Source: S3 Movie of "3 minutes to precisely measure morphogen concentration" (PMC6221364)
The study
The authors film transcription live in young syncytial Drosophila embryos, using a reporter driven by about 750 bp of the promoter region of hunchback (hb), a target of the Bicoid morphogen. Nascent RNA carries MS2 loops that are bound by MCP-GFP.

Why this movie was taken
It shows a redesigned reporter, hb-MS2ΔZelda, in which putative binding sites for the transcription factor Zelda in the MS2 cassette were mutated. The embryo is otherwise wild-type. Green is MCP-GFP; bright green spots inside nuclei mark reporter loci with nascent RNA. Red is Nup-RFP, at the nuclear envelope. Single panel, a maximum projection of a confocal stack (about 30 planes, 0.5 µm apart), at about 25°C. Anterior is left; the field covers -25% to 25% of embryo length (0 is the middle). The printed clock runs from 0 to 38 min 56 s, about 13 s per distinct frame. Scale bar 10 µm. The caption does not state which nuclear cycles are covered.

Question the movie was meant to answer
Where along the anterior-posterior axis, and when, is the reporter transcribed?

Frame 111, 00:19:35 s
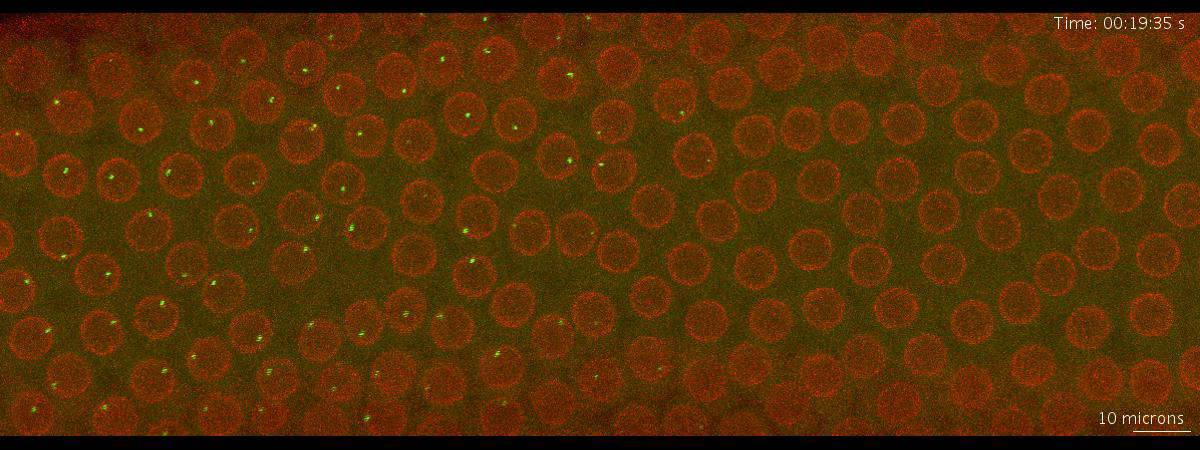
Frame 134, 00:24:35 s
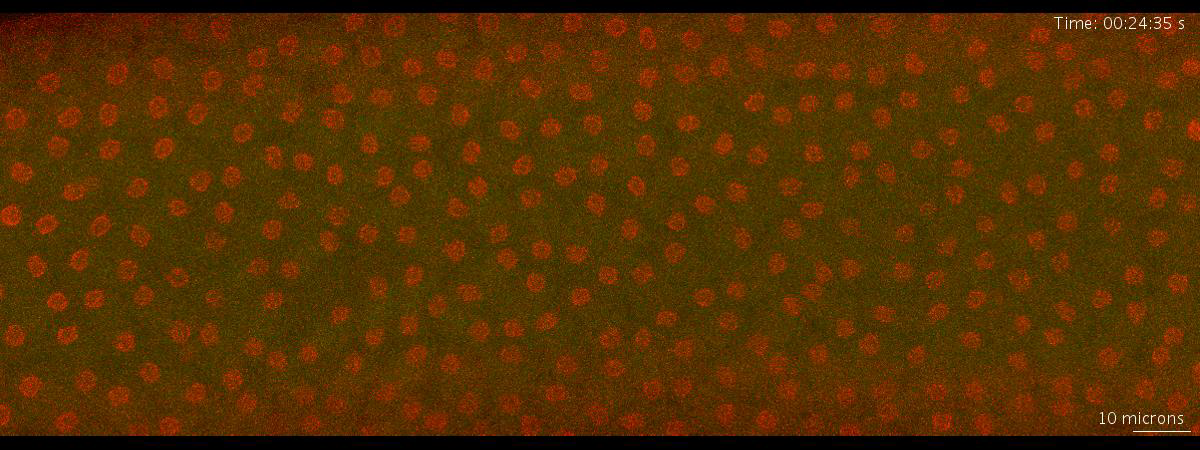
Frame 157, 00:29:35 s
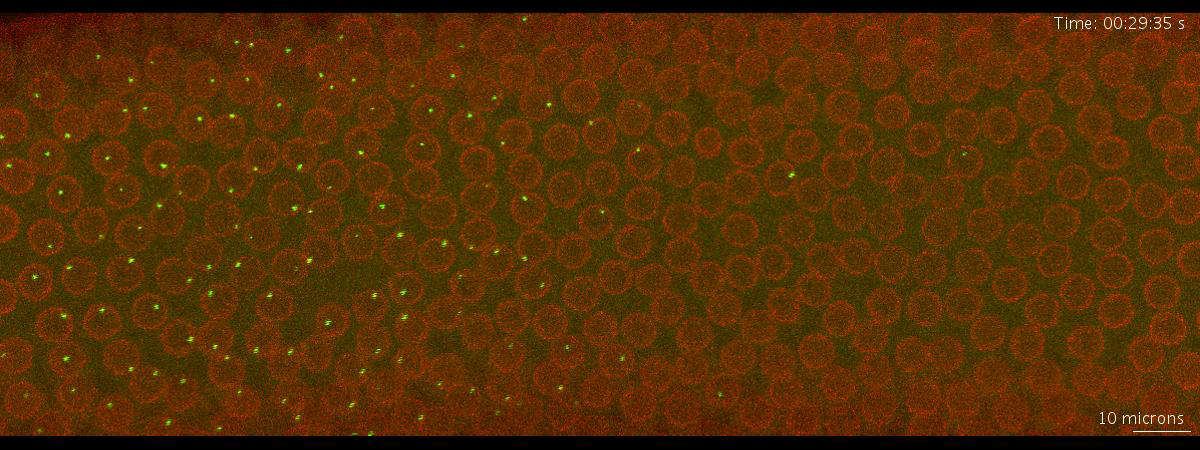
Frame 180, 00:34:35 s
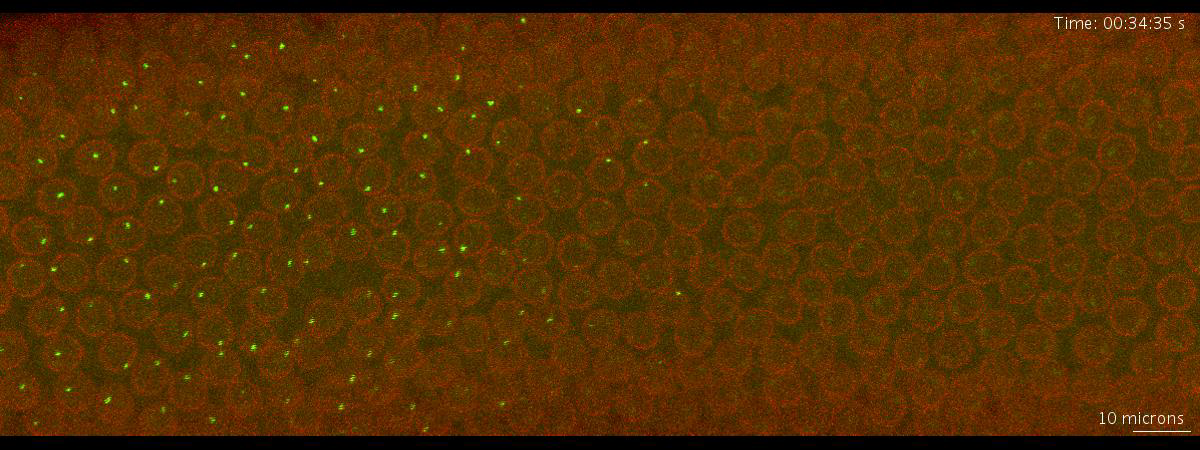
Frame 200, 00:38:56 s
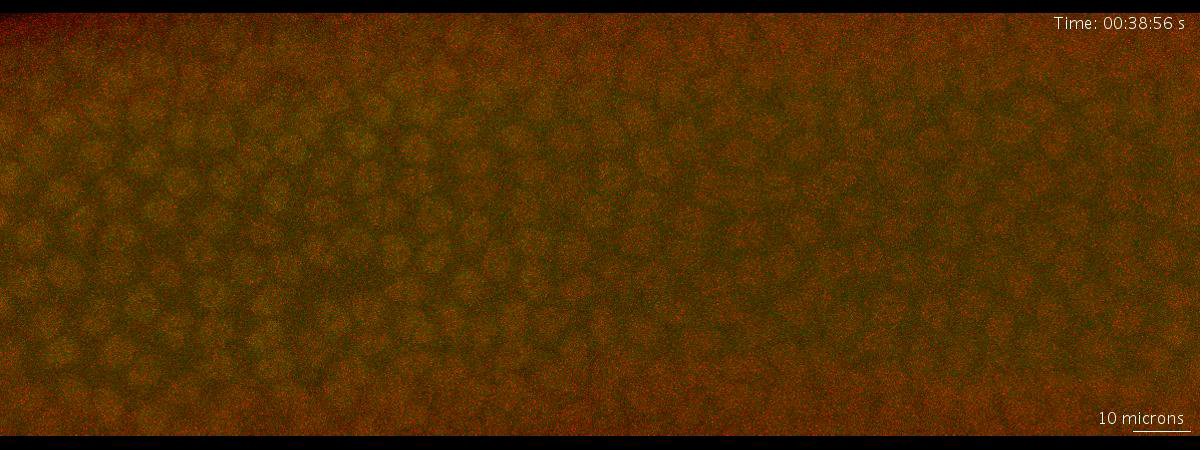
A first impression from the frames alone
Diffuse MCP-GFP in mitotic nuclear regions keeps the anterior pattern after the transcription spots vanish. Seen: after the spots go, anterior nuclear regions stay brighter in MCP-GFP than the cytoplasm and than posterior nuclei at 37:38 and 38:56. The difference fades near mid-embryo, where the spots had ended. Nup-RFP is comparable along the axis, so general retention of soluble protein does not explain it. Established: the fly embryonic spindle stays partly enclosed by membrane in mitosis. Inference: reporter RNA aborted or released at mitotic entry, with MCP-GFP bound, is probably retained in the spindle region. Mitosis would then carry a short-lived record of which nuclei had been active, and the haze might measure accumulated RNA better than spot brightness. Anteriorly varying MCP-GFP import or imaging depth is not excluded.

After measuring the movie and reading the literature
Dividing fly nuclei keep glow of recent transcription
In the three fly embryos with strong anterior reporter activity that could be followed into mitosis, the dots marking active genes vanish but the dividing regions of the active half stay filled for a few minutes with the RNA-binding fluorescent protein, most likely because reporter RNA is still trapped there.

What is missing comes first: no embryo without MS2 loops and no RNA FISH in mitosis is available here, so cause and RNA identity are untested.

These nuclei divide every 10-15 minutes, and transcription spots disappear at each mitosis. As the Nup-RFP rims dissolve at the end of cycle 13, anterior nuclear regions fill with diffuse MCP-GFP: contrast against cytoplasm goes from about +1 to +6.6 units in roughly 80 seconds, posterior regions reach 1-2. 69 of 71 anterior regions exceed every one of 71 posterior regions; in cycle 12, 37 of 38. Nup-RFP is nearly flat along the axis. In cycles 11 and 12 the effect sits on a darker baseline, mainly as loss of the dark nucleus.

The step appears in 7 of 7 measured mitoses in three embryos: S3 (cycles 11-13), 5'MS2-hb-18kb (12, 13) and Zelda heterozygote (12, 13). My first heterozygote measurement missed it because the crop was wrong. The Zelda germline clone, with few spots, has no lasting step, only a small early anterior excess. In the 5'MS2 embryo the haze follows anaphase figures and disperses by telophase.

Near the boundary, in S3, haze correlates with each nucleus's own integrated spot signal after removing position, Nup-RFP and earlier contrast (400-750 px: cycle 12 r=0.86, n=28; cycle 13 r=0.42, n=56). Inside the anterior plateau the link is absent in cycle 12 and weak in cycle 13, and a few almost spotless anterior nuclei are hazy. So the pattern is a good record of the domain, and an imperfect record of single nuclei.

The best reading (inference, about 80%) is that MCP-GFP bound to reporter RNA is held in the partly enclosed spindle region; that partial enclosure is established knowledge. The first reader stressed RNA aborted at mitotic entry. Nuclei that lost spots early (n=11) or late (n=10) brightened almost together, in step with envelope dissolution, so I lean to MCP-GFP entering and labelling RNA already there, with released nascent RNA adding to it. Mean spot loss and haze rise overlap closely, so this remains open; a maximum projection also hides dim nuclear signal in interphase.

The paper quantifies spots only in the passages, Figs 3, 5, 6, 7 and supplements opened. The nearest paper opened, PMC9667882, mentions abortion of transcripts at mitosis and subtracts nucleoplasmic signal. I found no report of this haze, but searched titles and abstracts only.

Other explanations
1. Haze is mainly nascent RNA released from the locus at mitotic entry (25-30% as dominant source, within the core explanation). For: spot loss and haze rise overlap frame by frame. Against: nearly synchronous rise whatever a nucleus's own spot history; haze content not smaller than the spot.

2. Anterior nuclei admit or retain more MCP-GFP independently of the reporter (about 12-15%). For: no MS2-less embryo available; general rise in posterior nc13; weak link to spot activity inside the plateau; small early anterior excess in the germline clone. Against: flat Nup-RFP; plateau over 100 s rather than a mitotic wave; boundary-zone correlation after removing position; no lasting step in the germline clone.

3. Depth, curvature, red-to-green bleed or compression (under 5%). For: maximum projection, lossy video, field offset in the 5'MS2 movie. Against: local cytoplasm reference, flat red, 7 of 7 mitoses in different fields.

4. Late nc13 MCP aggregates (under 3%). Against: they are spots also present posteriorly and gone when haze peaks; haze also occurs in nc11 and nc12.

5. Interphase nuclear accumulation merely continuing, with no change at mitosis (under 10%). Against: anterior-posterior difference 0.5 at frame 184, 5.5 at 192. Caveat: maximum projection hides nuclear signal dimmer than cytoplasm.

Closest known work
Nearest opened: PMC9667882 (passages read). Same: live hbP2-MS2 with MCP-mCherry in nc12; states as background that nascent transcripts are aborted on entering mitosis. Differs: foci only, nucleoplasmic median subtracted; no mitotic haze in the passages read. Left as new: the reporter-patterned haze itself, its onset with envelope dissolution, its boundary-zone correlation with earlier spots, and its loss at telophase.
PMC6221364 (source; passages and figures read): same movie, spots only.
PMC8077512 (passages read): SunTag-hb mRNAs, cytoplasmic single molecules, MCP-RFP; no mitotic retention in passages read.
PMC7982776 (passages read): protocol; treats unbound MCP-GFP as background to subtract.
PMC8975551 (passages read): later hb-MS2 reporters; spots only.
PMC8491657 (abstract seen, not opened): nuclear compartment boundary persists in mitosis of fly neural stem cells; related principle, no RNA.
Lucas et al. 2013 and Shermoen and O'Farrell 1991 not opened; leads only.

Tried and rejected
- First spot measure gave many false 'on' calls in dark posterior nuclei (25-93% in nc12) and a spurious posterior correlation; replaced by a difference-of-Gaussians detector calibrated on posterior nuclei (false on 1% nc12, 10% nc13). Late nc13 posterior aggregates still count as spots: 26 posterior nuclei had 5 or more 'on' frames, without extra haze (1.9 against 1.7).
- First heterozygote profiles showed no step, because the crop rows were wrong (blank rows included, real rows left out). Re-measured with rows from the image: nc12 frame 102 -0.8/-0.7/-1.7/-2.7/-2.7; nc13 frame 150 1.7/2.2/1.3/0.5/-0.3; frame 158 1.7/4.0/3.5/2.3/1.3, where the most anterior bin is no longer high.
- nc10 mitosis in S3: inconclusive.
- Claim that haze measures RNA better than spot brightness: untested.
- Timing to separate RNA release from MCP entry: curves too parallel.
- Spot boundary fits in 5'MS2 did not converge well; compared by eye.
- Total green anterior-posterior difference: dominated by field shading.

